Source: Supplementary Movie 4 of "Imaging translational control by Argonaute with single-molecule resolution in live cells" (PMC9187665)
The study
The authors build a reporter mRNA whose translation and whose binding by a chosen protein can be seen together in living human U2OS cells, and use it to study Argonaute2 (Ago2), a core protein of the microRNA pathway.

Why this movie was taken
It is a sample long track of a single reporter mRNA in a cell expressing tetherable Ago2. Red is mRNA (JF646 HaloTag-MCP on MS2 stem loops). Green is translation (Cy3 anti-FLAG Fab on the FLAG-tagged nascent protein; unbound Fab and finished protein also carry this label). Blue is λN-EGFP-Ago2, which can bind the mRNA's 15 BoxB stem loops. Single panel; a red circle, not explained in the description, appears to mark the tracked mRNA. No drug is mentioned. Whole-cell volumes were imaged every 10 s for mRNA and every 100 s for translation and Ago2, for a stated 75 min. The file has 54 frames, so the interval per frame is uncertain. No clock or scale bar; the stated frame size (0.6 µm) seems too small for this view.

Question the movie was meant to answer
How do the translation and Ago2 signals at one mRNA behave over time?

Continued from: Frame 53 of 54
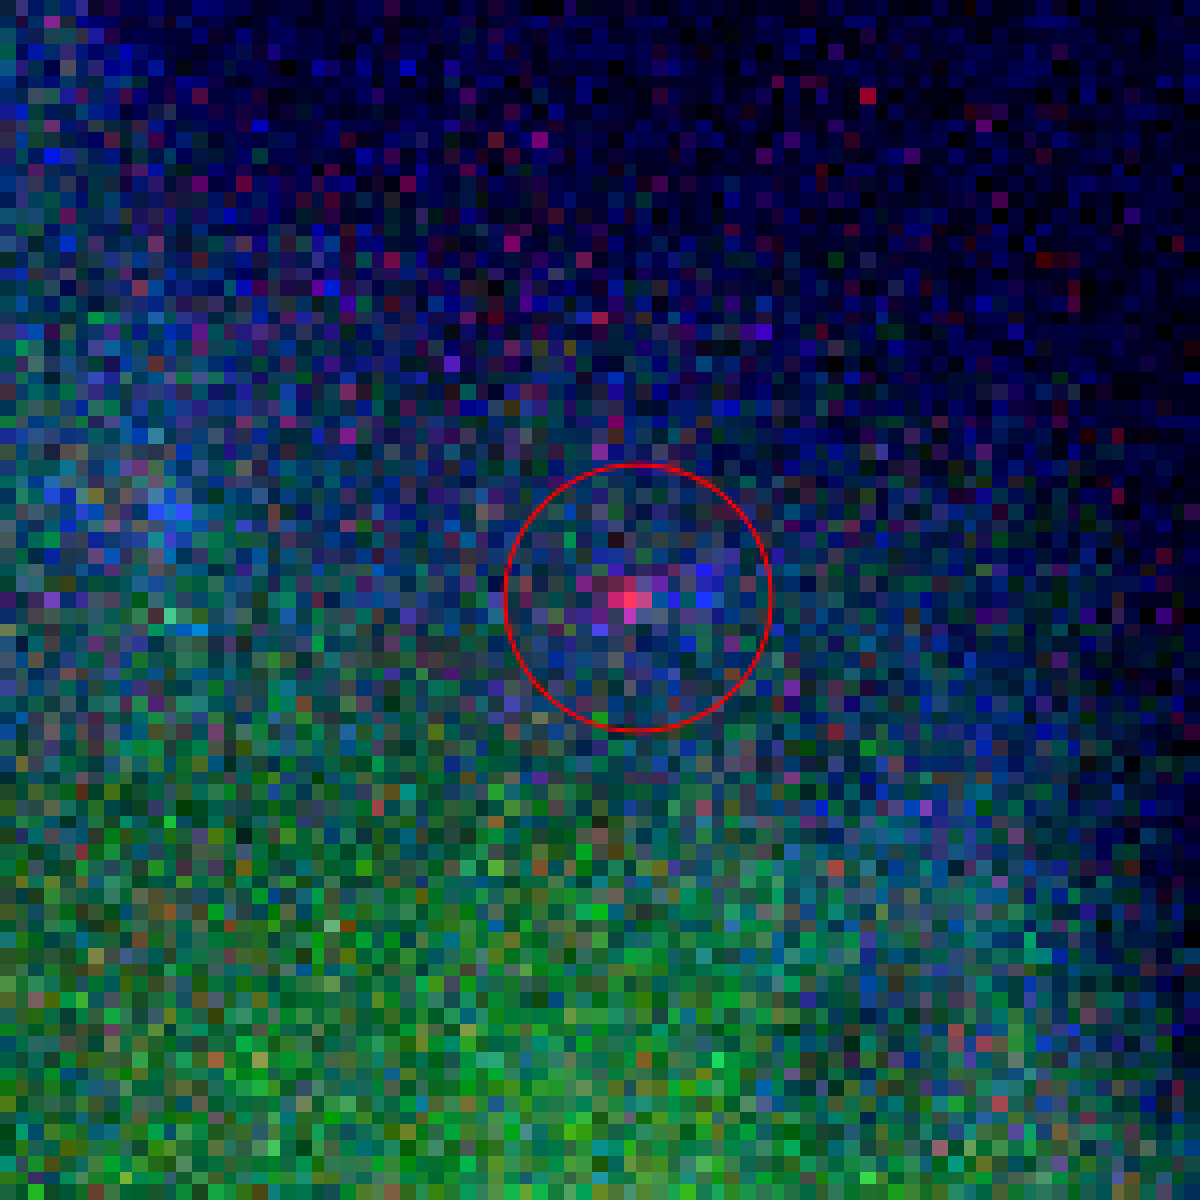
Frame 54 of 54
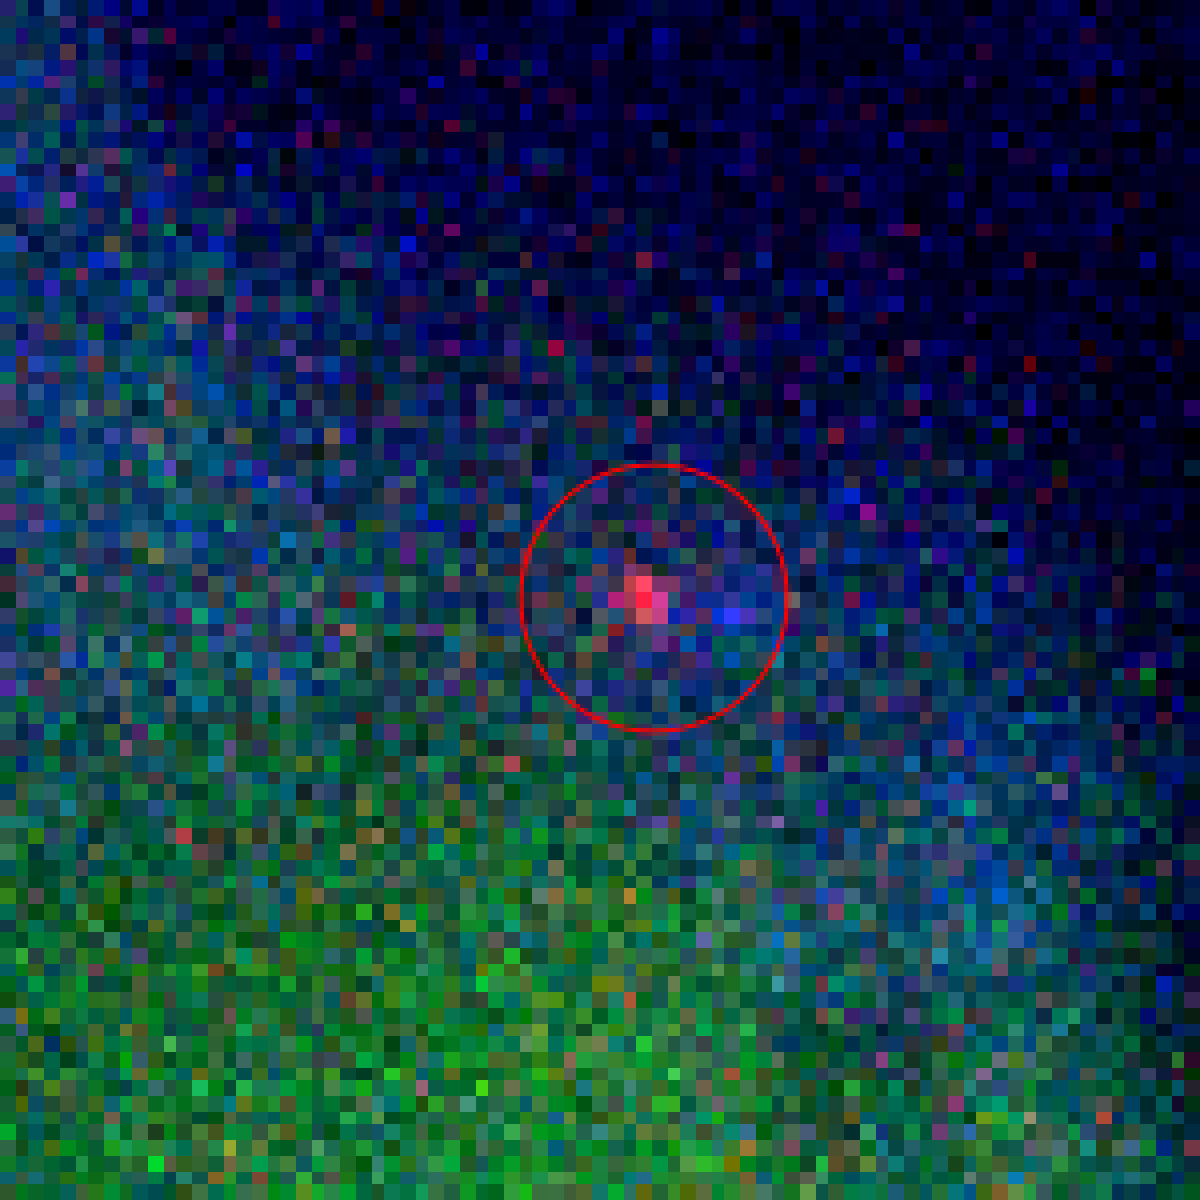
The reporter mRNA ends the movie intact enough to hold its MCP label, still without detectable translation. Its MCP spot is larger and brighter again, which weakens the possibility I raised of early RNA decay; photobleaching or permanent loss of MCP would not reverse like this, so the earlier dimming was more likely focus or noise.

No distinct Fab peak accompanies the recovered RNA, and the pale pixels within its spot stay within earlier flicker. The neighbouring Ago2 focus remains separate at a similar distance. Both shift slightly in roughly the same direction, which could be drift or shared cytoplasmic motion and does not show binding. The weak Ago2 signal between them is less distinct, so a bridge or docking remains unsupported.

Across the track, translation faded gradually over about the first 25 to 30 minutes, during the period when Ago2 on the mRNA was strongest. It stayed off while that Ago2 signal became intermittent and then near background, and no RNA loss is shown. This order fits Ago2 repressing translation before decay, but spontaneous silencing of this one mRNA remains possible.

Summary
The reporter mRNA shows its translation through Fab bound to FLAG-tagged nascent chains, and λN-Ago2 can bind its BoxB loops without a microRNA. In other work, Ago2 recruits TNRC6 and CCR4-NOT, which repress translation and promote decay. Times are approximate, assuming 83–100 s per frame. Fab and Ago2 share the same small average displacement from MCP, most simply a channel shift, so signals at that displacement are read as lying on the mRNA.

The mRNA begins translated, with little detectable Ago2. Weak Ago2 appears on it by frame 2 and repeatedly by frames 6–9 (7–13 min). Fab is highest at frames 4–5, about half of that by frames 7–9, and roughly a quarter by frame 10 (12–15 min). A bright Ago2 body coincides with the mRNA at frames 12–14 and separates at frames 15–16 (19–25 min); weaker Ago2 stays on the mRNA. The last small Fab signal is at frame 18, and no distinct peak remains from frame 19 (25–30 min), apart from faint signal around frames 27–29. Ago2 on the mRNA then becomes intermittent and is near background late, while a separate Ago2 body lingers nearby. The MCP label dims but recovers to frame 54 (74–88 min), so RNA loss is not shown.

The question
The movie answers this partly. Translation is high in frames 1–6, falls gradually with small fluctuations through frames 7–18, and stays near background afterwards. Ago2 on the mRNA is near absent in frame 1, recurs from frame 2, is strongest around frames 6–14, partly because of the passing body, is modest and intermittent in frames 16–44, and is hard to detect in frames 45–54.

The mRNA therefore goes from translated with little Ago2, through a gradual loss of ribosomes while Ago2 is present, to lasting silence. That order fits repression by tethered Ago2. In other work, microRNAs repress translation within about 30 min of binding and cause decay within about 60 min (PMC8931058). One track, noise, nearby Ago2 particles, possible tracking switches around frames 31–37 and the lack of an untethered control leave cause unproven.

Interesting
1. A bright Ago2 body coincides with the mRNA and then leaves it (frames 12–16), while weaker Ago2 remains. Ago2 bodies, perhaps P-bodies, may contact mRNAs and exchange Ago2 with them, or simply pass. I am fairly sure they separate, less sure they touched. Simultaneous fast imaging with a P-body marker such as DDX6, and λN-lacking Ago2 for comparison, would test this.

2. The mRNA keeps its MCP label for roughly 48–58 min after its distinct Fab peak is lost. Silencing may long precede decay, or a deadenylated RNA may persist. I am fairly sure the label persists, less sure one molecule was followed throughout, and MCP does not report the tail or coding region. Many tracks, FISH probes at both ends and CCR4-NOT inhibition would help.

3. Translation fades over many minutes and stays off after Ago2 on the mRNA weakens (frames 4–19, then 42–54). Ago2 may lower initiation so that loaded ribosomes run off slowly, and the silent state may outlast most of the bound Ago2. Slow run-off is plausible because Fab spots in a companion Ago2 cell take tens of minutes to fade after harringtonine. I have moderate confidence in the gradual loss, low confidence that Ago2 really left. Calibrated Fab and EGFP intensities, BoxB-lacking reporters and releasable tethering would separate these.

